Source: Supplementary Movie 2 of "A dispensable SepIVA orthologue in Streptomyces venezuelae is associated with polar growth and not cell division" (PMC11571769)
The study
SepIVA is a coiled-coil protein reported to act in septation in mycobacteria. The authors delete its gene in S. venezuelae, a filamentous bacterium that grows as branching hyphae and later forms spores, and examine growth, division and sporulation.

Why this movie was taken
To follow the cell division protein FtsZ in live hyphae of the sepIVA deletion mutant (strain LUV125), for comparison with a wild-type strain filmed the same way. FtsZ is fused to the fluorescent protein YPet (shown green), overlaid on phase contrast (grey). Cells grow in MYM medium in a CellASIC ONIX2 microfluidic system; after an initial 4-6 h of vegetative growth, spent medium is pumped in to induce sporulation. Single panel, one frame every 10 min, no printed clock. Scale bar 5 µm.

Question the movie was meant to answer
Where and when does FtsZ-YPet signal appear in the hyphae, and how does it change over time in this strain?

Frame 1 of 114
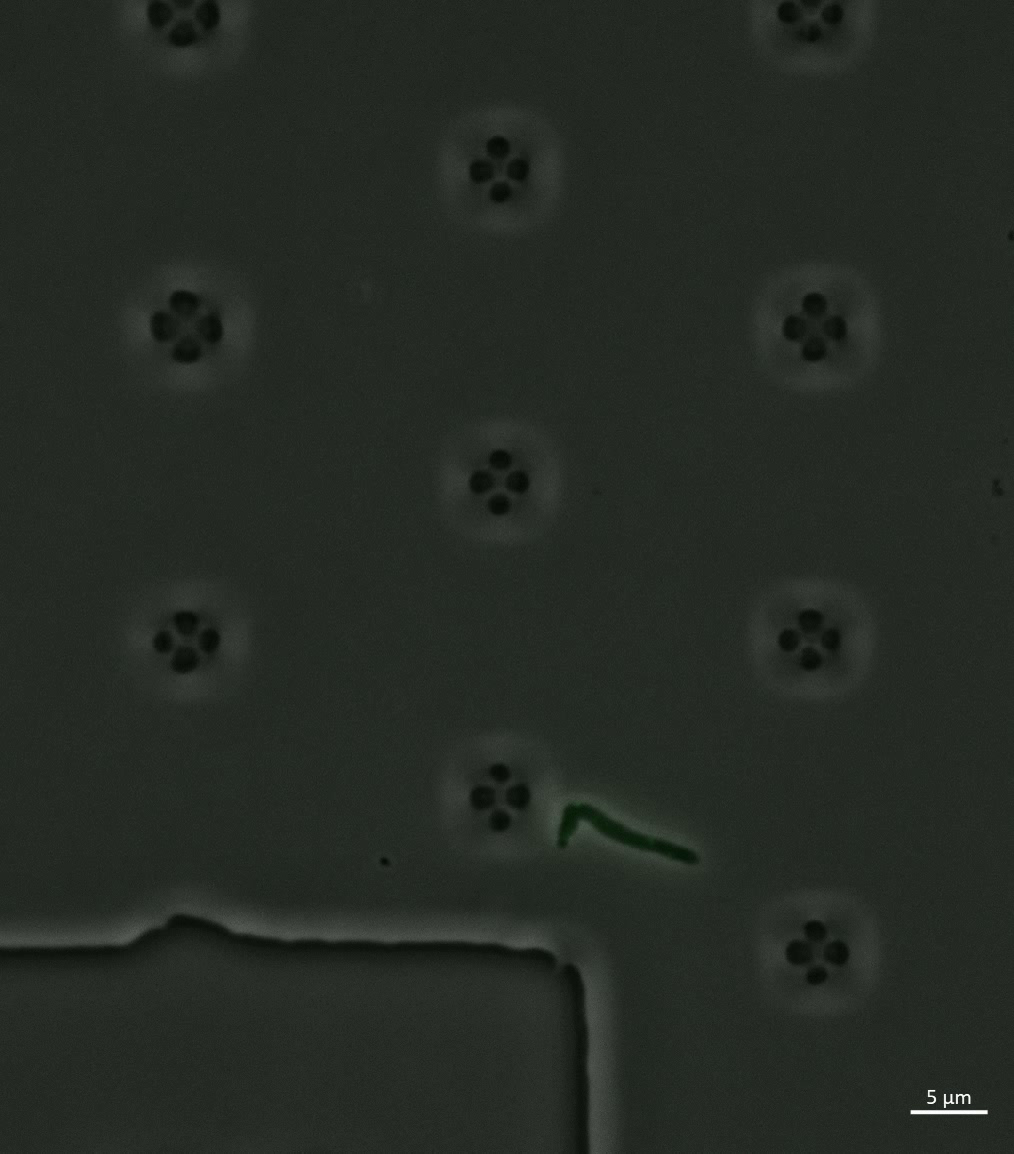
A single young hypha of *Streptomyces venezuelae*, about 11 µm long, lies trapped among the support posts of a microfluidic chamber. In *Streptomyces*, hyphae extend by inserting new wall at their tips, guided by DivIVA, and they branch without splitting into separate cells. FtsZ, the tubulin-like protein that polymerises beneath the membrane and recruits the division machinery, works in two modes. In vegetative hyphae it forms occasional, widely spaced rings that build cross-walls, leaving long multigenomic compartments. When hyphae commit to sporulation, FtsZ levels rise and ladders of regularly spaced rings form almost together, cutting the filament into single-genome prespores. FtsZ-YPet reports both, and this movie asks whether they still occur without SepIVA, a coiled-coil protein tied to septation in mycobacteria, assuming this is the mutant recording.

At the start the hypha appears to be in early vegetative growth: it is short, sharply bent near one end and has no clear branch. FtsZ-YPet is dim and spread along the whole filament, with no resolvable ring or ladder, so most of it is probably unassembled in the cytoplasm, although some of this faint signal could be autofluorescence. The bend may mark where the filament emerged from a spore or fragment, but one frame cannot show that, nor which end is growing.

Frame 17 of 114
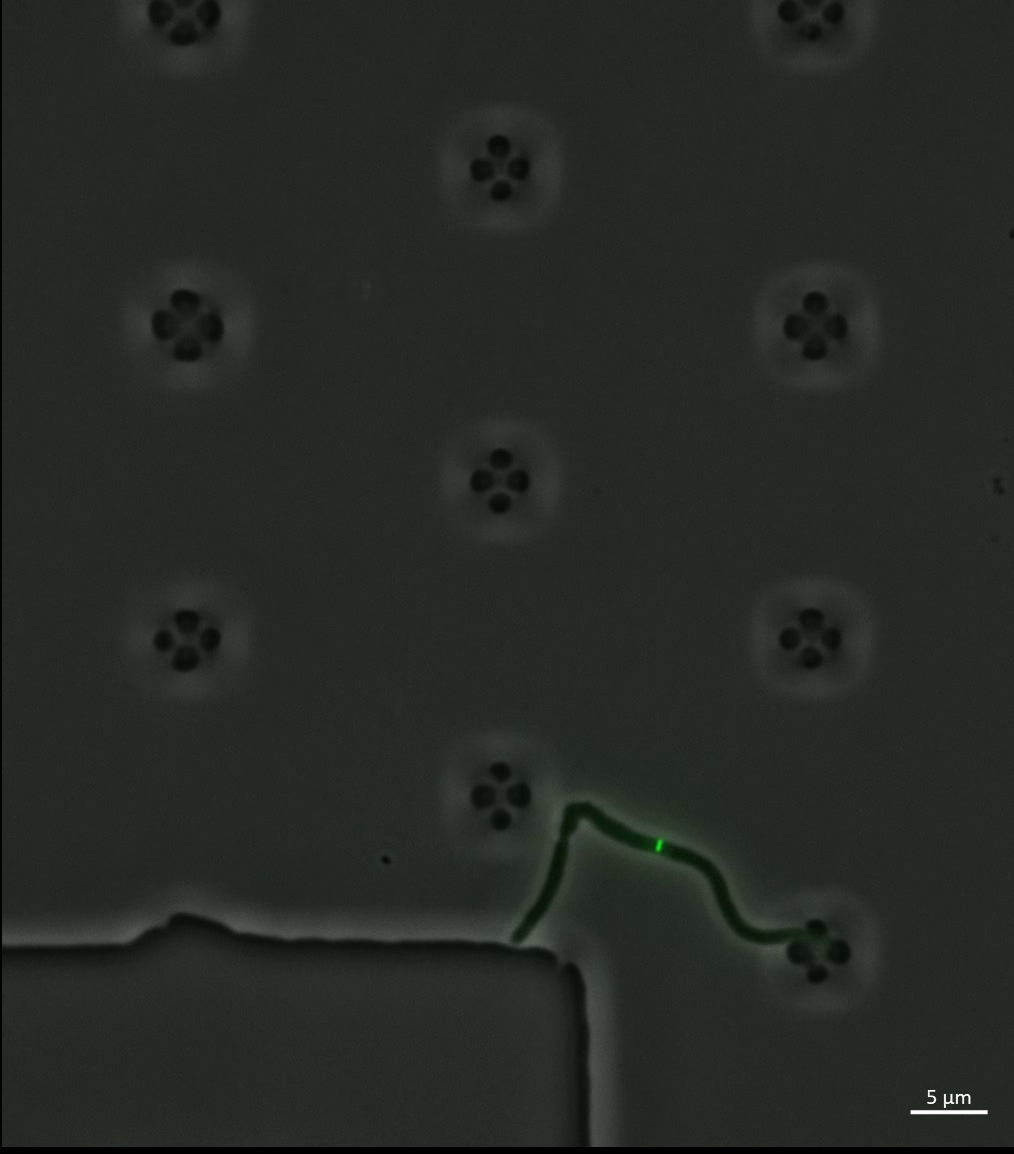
The hypha is growing from both tips and has assembled a single Z-ring, as expected when a vegetative hypha lays down its first cross-wall. The file holds each exposure for two frames, so at 10 min per distinct exposure this interval lasts about 70 min. In that time the short arm lengthens by roughly 7 µm and the long arm by about 9 µm, while the bend stays in place. That settles the earlier question of which end grows and fits wall insertion at the tips, which now press against the chamber wall and a post.

FtsZ-YPet shows only faint, unsteady spots for the first 20 min. By about 30 min a ring spans the long arm some 6 µm from the bend, then it brightens in place as the tip moves away, so FtsZ is being recruited to a site in older, non-extending wall. The latest ring looks thicker and more compact, perhaps because the filaments are bundling or the septum is closing, but the hypha does not visibly pinch and a finished septum cannot be seen. If this is the mutant, SepIVA is dispensable for building this ring.

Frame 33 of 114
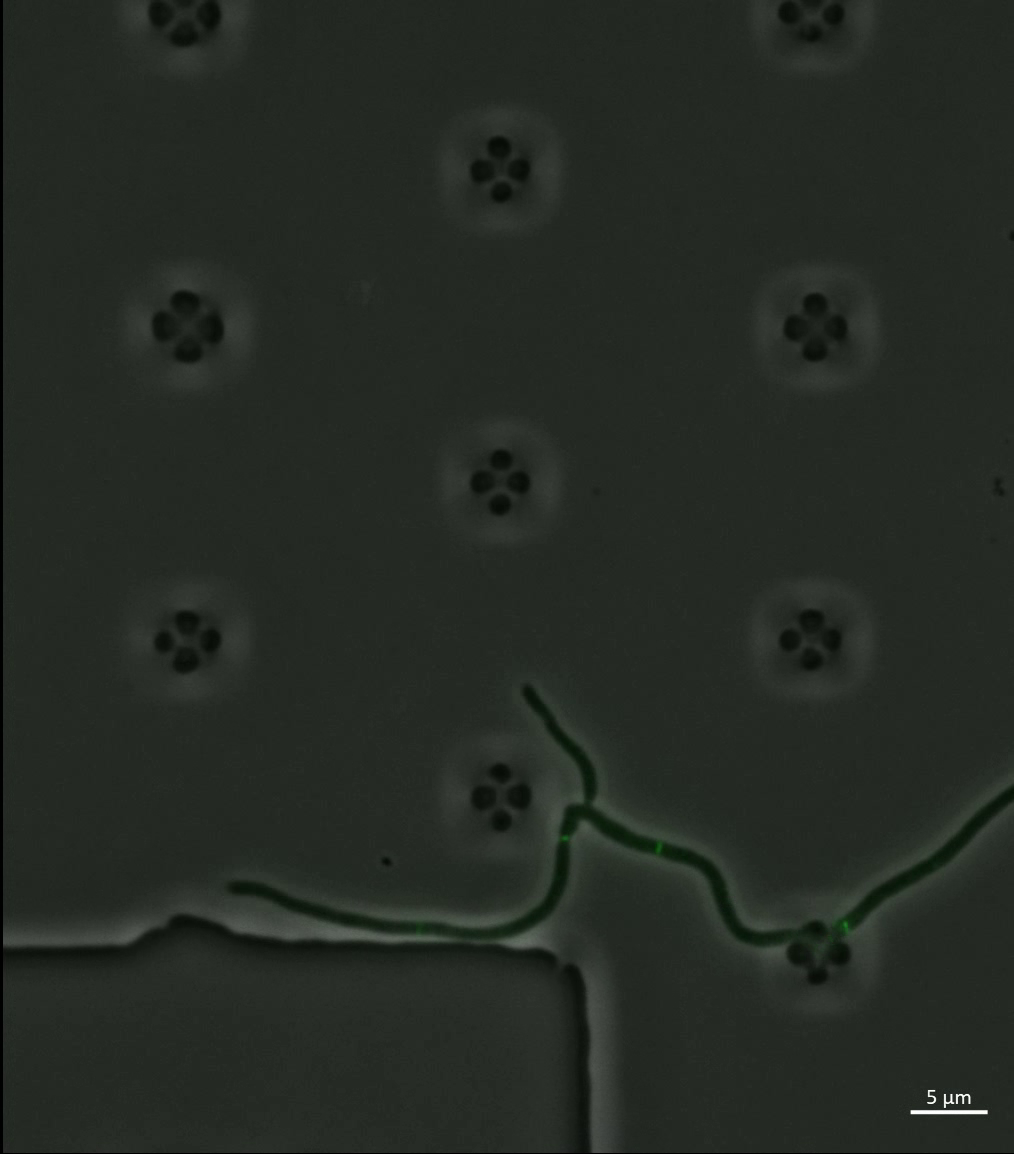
The hypha is becoming a branched, compartmented mycelium, and it is still vegetative. Within 10-20 min a new tip buds beside the bend, then lengthens to roughly 9 µm; in *Streptomyces*, DivIVA assembling at a lateral wall site starts such branches. The short arm adds about 18 µm in 80 min, against 7 µm in the previous 70 min, while the other arm threads past the post and leaves view, so growth has accelerated.

FtsZ now works as sequential single rings. The first ring dims within about 30 min to a thin, stationary band, and a second flares on the short arm near the bend before fading likewise. Because the second appears bright after the first dims, bleaching alone is unlikely; much of the FtsZ probably leaves as each cross-wall closes. A third structure is still mobile: over the last 30 min it steps about 3 µm tipward through the post, and a fainter spot seen earlier farther back may be the same one. A faint band also appears far along the short arm. Sites lie roughly 8–15 µm apart, with no sporulation ladder.

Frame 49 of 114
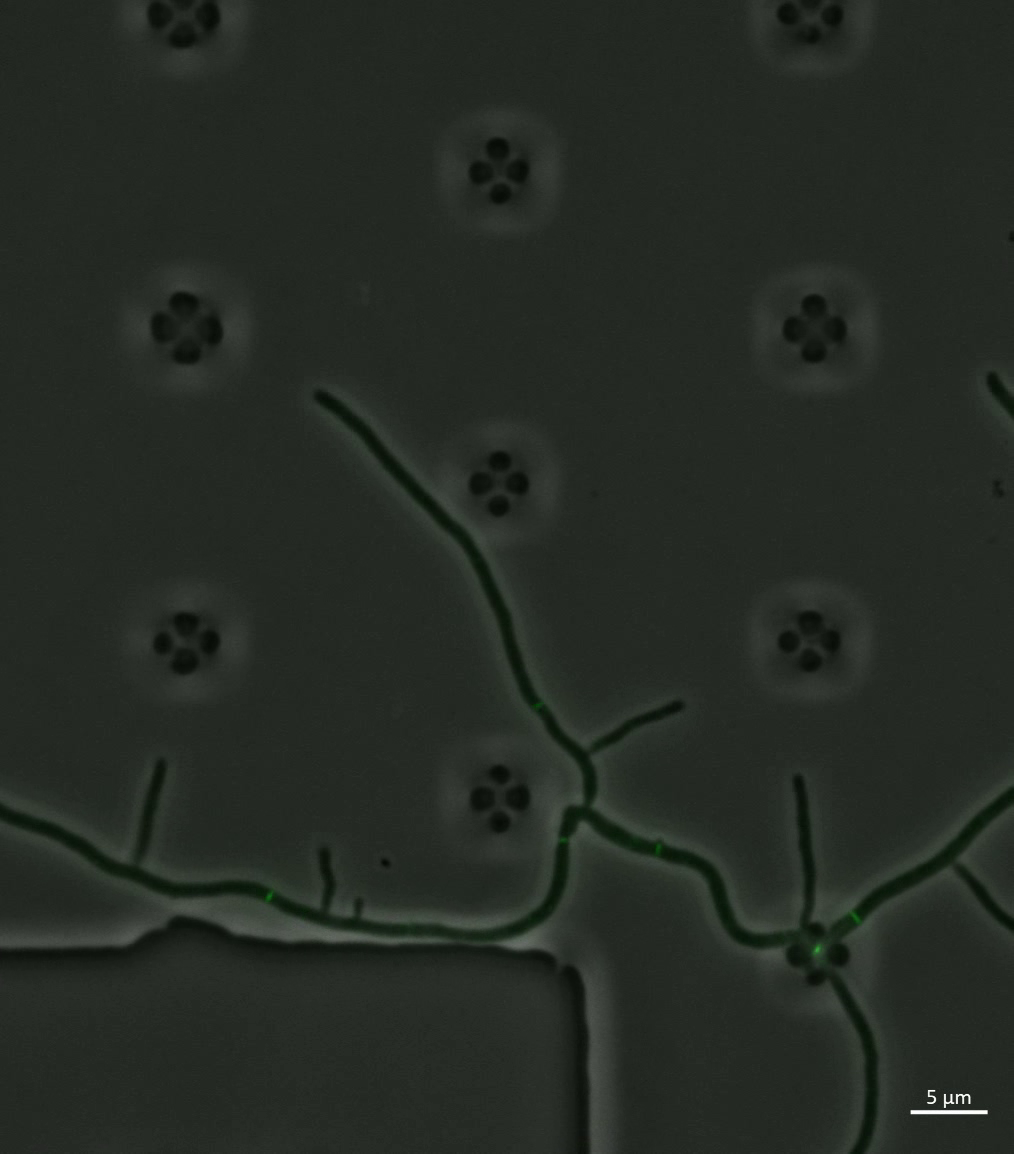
The mycelium is expanding by branching, so growth now comes from many tips. Over about 80 min, seven lateral branches emerge from older walls. Five appear within about 20 min of one another, while the first branch adds roughly 23 µm.

FtsZ still forms isolated rings, including a new one on that first branch and a weak, intermittent band at its base beside the bend. The faint band on the short arm brightens but does not stay put: in small successive steps it shifts about 10 µm tipward over roughly 70 min, then stops, while nearby bends and new buds hold their positions. The FtsZ structure is therefore relocating along the wall, probably by filament turnover and reassembly before it commits to a septation site. The paper's companion FtsZ-YPet movie, probably the wild type, shows a similar tipward shift of about 4 µm before a ring settles, so relocation need not reflect loss of SepIVA. The ring beyond the post has now settled.

The two oldest rings persist as thin bands, so a little FtsZ remains at these sites. After about 3.8 h of recording, no ladder has formed; whether the spent medium has arrived yet cannot be seen.

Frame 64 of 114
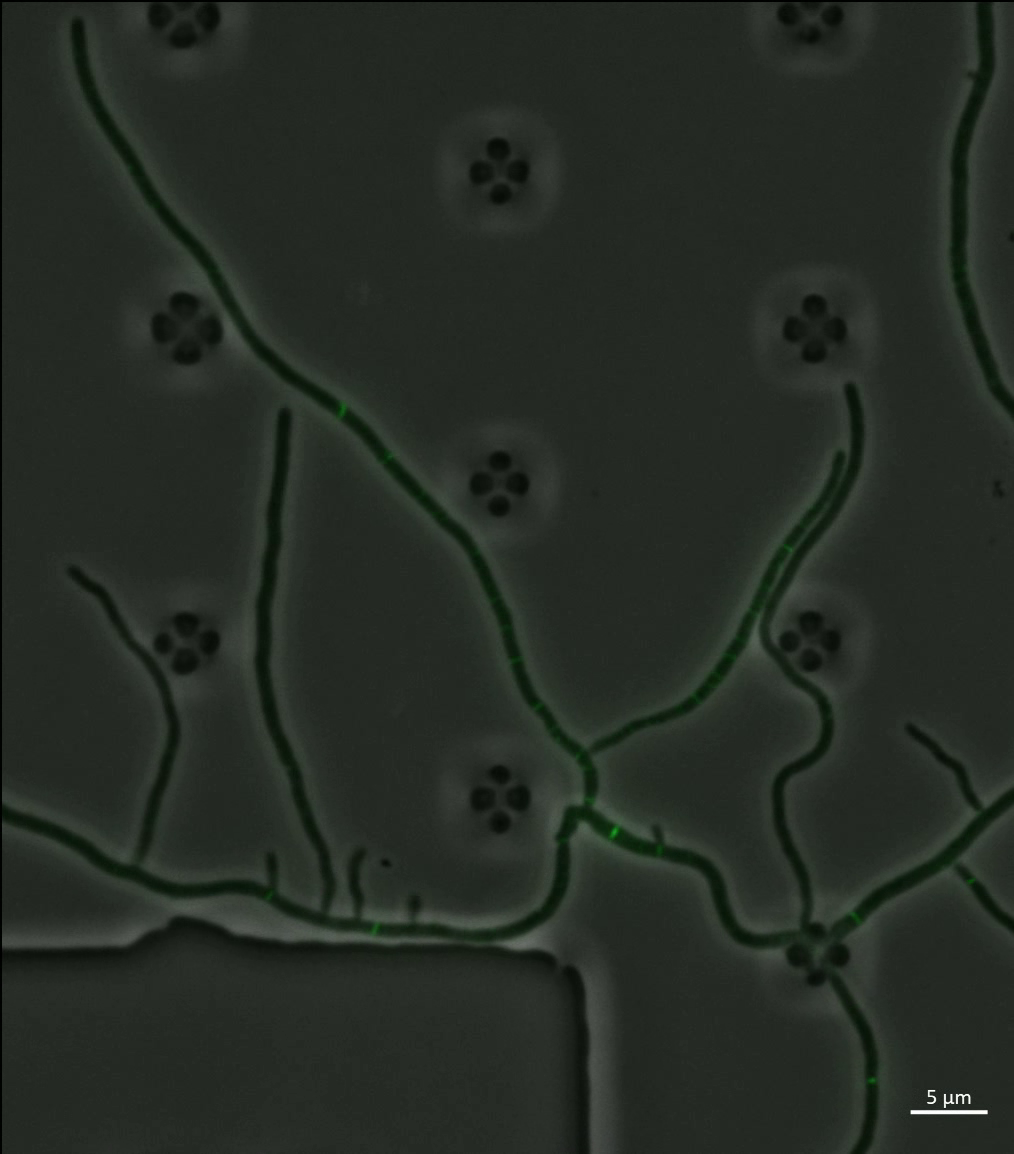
The mycelium is still growing by tips and branches, but some hyphae are assembling FtsZ more densely. The first branch adds about 29 µm in 70 min, and roughly five new buds emerge. Two arise beside established rings, possibly because cross-walls favour nearby tip formation; the one near the bend stalls.

FtsZ again searches before settling. One structure beneath the post shifts about 9 µm tipward down the lower hypha, then stays put. On the short arm a weak band appears, is replaced 10 min later by one about 3.5 µm nearer the bend, then sharpens back at the first site, so the choice is not always a one-way march. New rings also hold in place at the base of the first branch and between the bend and the oldest ring, closing off smaller compartments around the bend if they complete septa.

Over the last 30 min FtsZ-YPet rises by about 40-70% in the first branch and in the branch near its base. The latter gains faint bands roughly 1.5–3 µm apart, closer than the earlier 8–15 µm, while its neighbour's tip overtakes it. FtsZ is probably accumulating, perhaps ahead of sporulation, but there is no regular ladder yet.

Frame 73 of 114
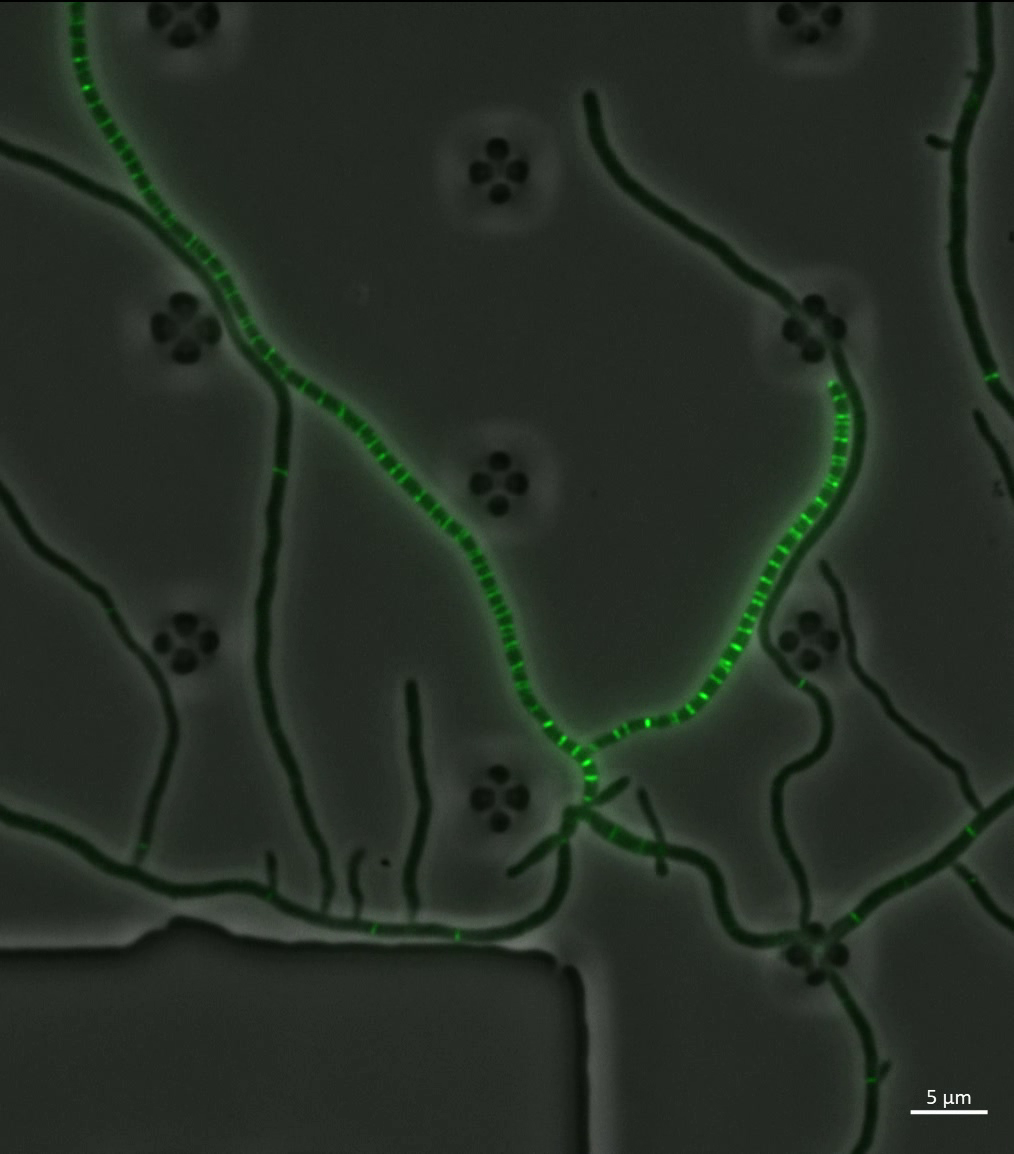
Two hyphae have switched from vegetative growth to sporulation septation, which supports the earlier guess. The first branch and the branch arising near its base fill with FtsZ-YPet over about 50 min, forming ladders with rings roughly 1.25 µm apart. On the first branch, bands appear first toward the base and reach the far end of its visible length within 20-30 min. Early bands are sparse, and on the side branch they shift by about half a spacing between exposures; only in the last 20-30 min do most hold position and brighten, so the ladder too passes through a searching phase before it locks. The side branch's tip adds about 4–5 µm, then stops as its ladder emerges, while its neighbour grows roughly 25 µm further.

In *Streptomyces*, WhiA activates *ftsZ* and probably helps end tip growth by repressing *filP* (PMC3781837). That programme probably acts here compartment by compartment: the ladder stops at the ring already present at the base of the first branch, while adjoining hyphae in the same medium still elongate, branch and make isolated rings. The new medium alone therefore does not set the timing.

Ring intensity is uneven and no constriction is visible, so septum completion is unproven. If this is the mutant, SepIVA is dispensable for ladder assembly.

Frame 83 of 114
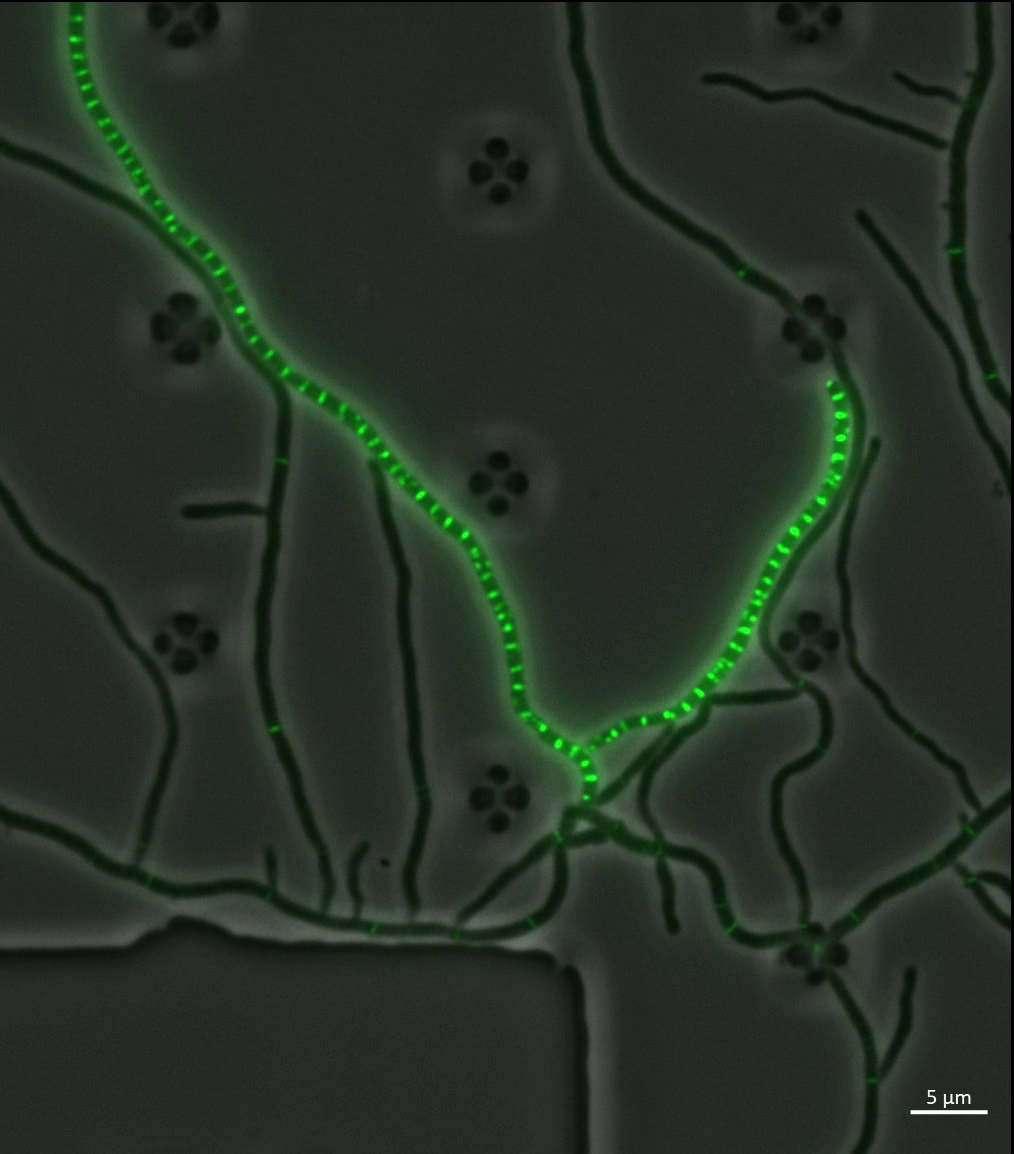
The two sporulating hyphae have moved from placing division sites to maturing them. Over about 50 min, their Z-rings stay in place, about 1.25 µm apart, while FtsZ-YPet in each hypha rises a further 1.6- to 1.8-fold and sharpens from thin cross-bands into brighter, compact ovals. The side branch's tip does not advance, so growth arrest holds. Filament bundling probably concentrates FtsZ at each site; septal ingrowth could also be narrowing the rings, but the hyphal outline shows no clear constriction. By the end some sites look split or speckled, perhaps an early sign of disassembly.

The neighbouring hyphae remain vegetative. One branch grows steadily by about 14 µm until its tip meets the ladder-bearing hypha, and its contact leaves the ladder intact. Single new rings form on other hyphae, and a new branch emerges beside an established ring, strengthening the suggested link between cross-walls and branching. Short branches near the bend also lengthen, so growth there was not permanently blocked.

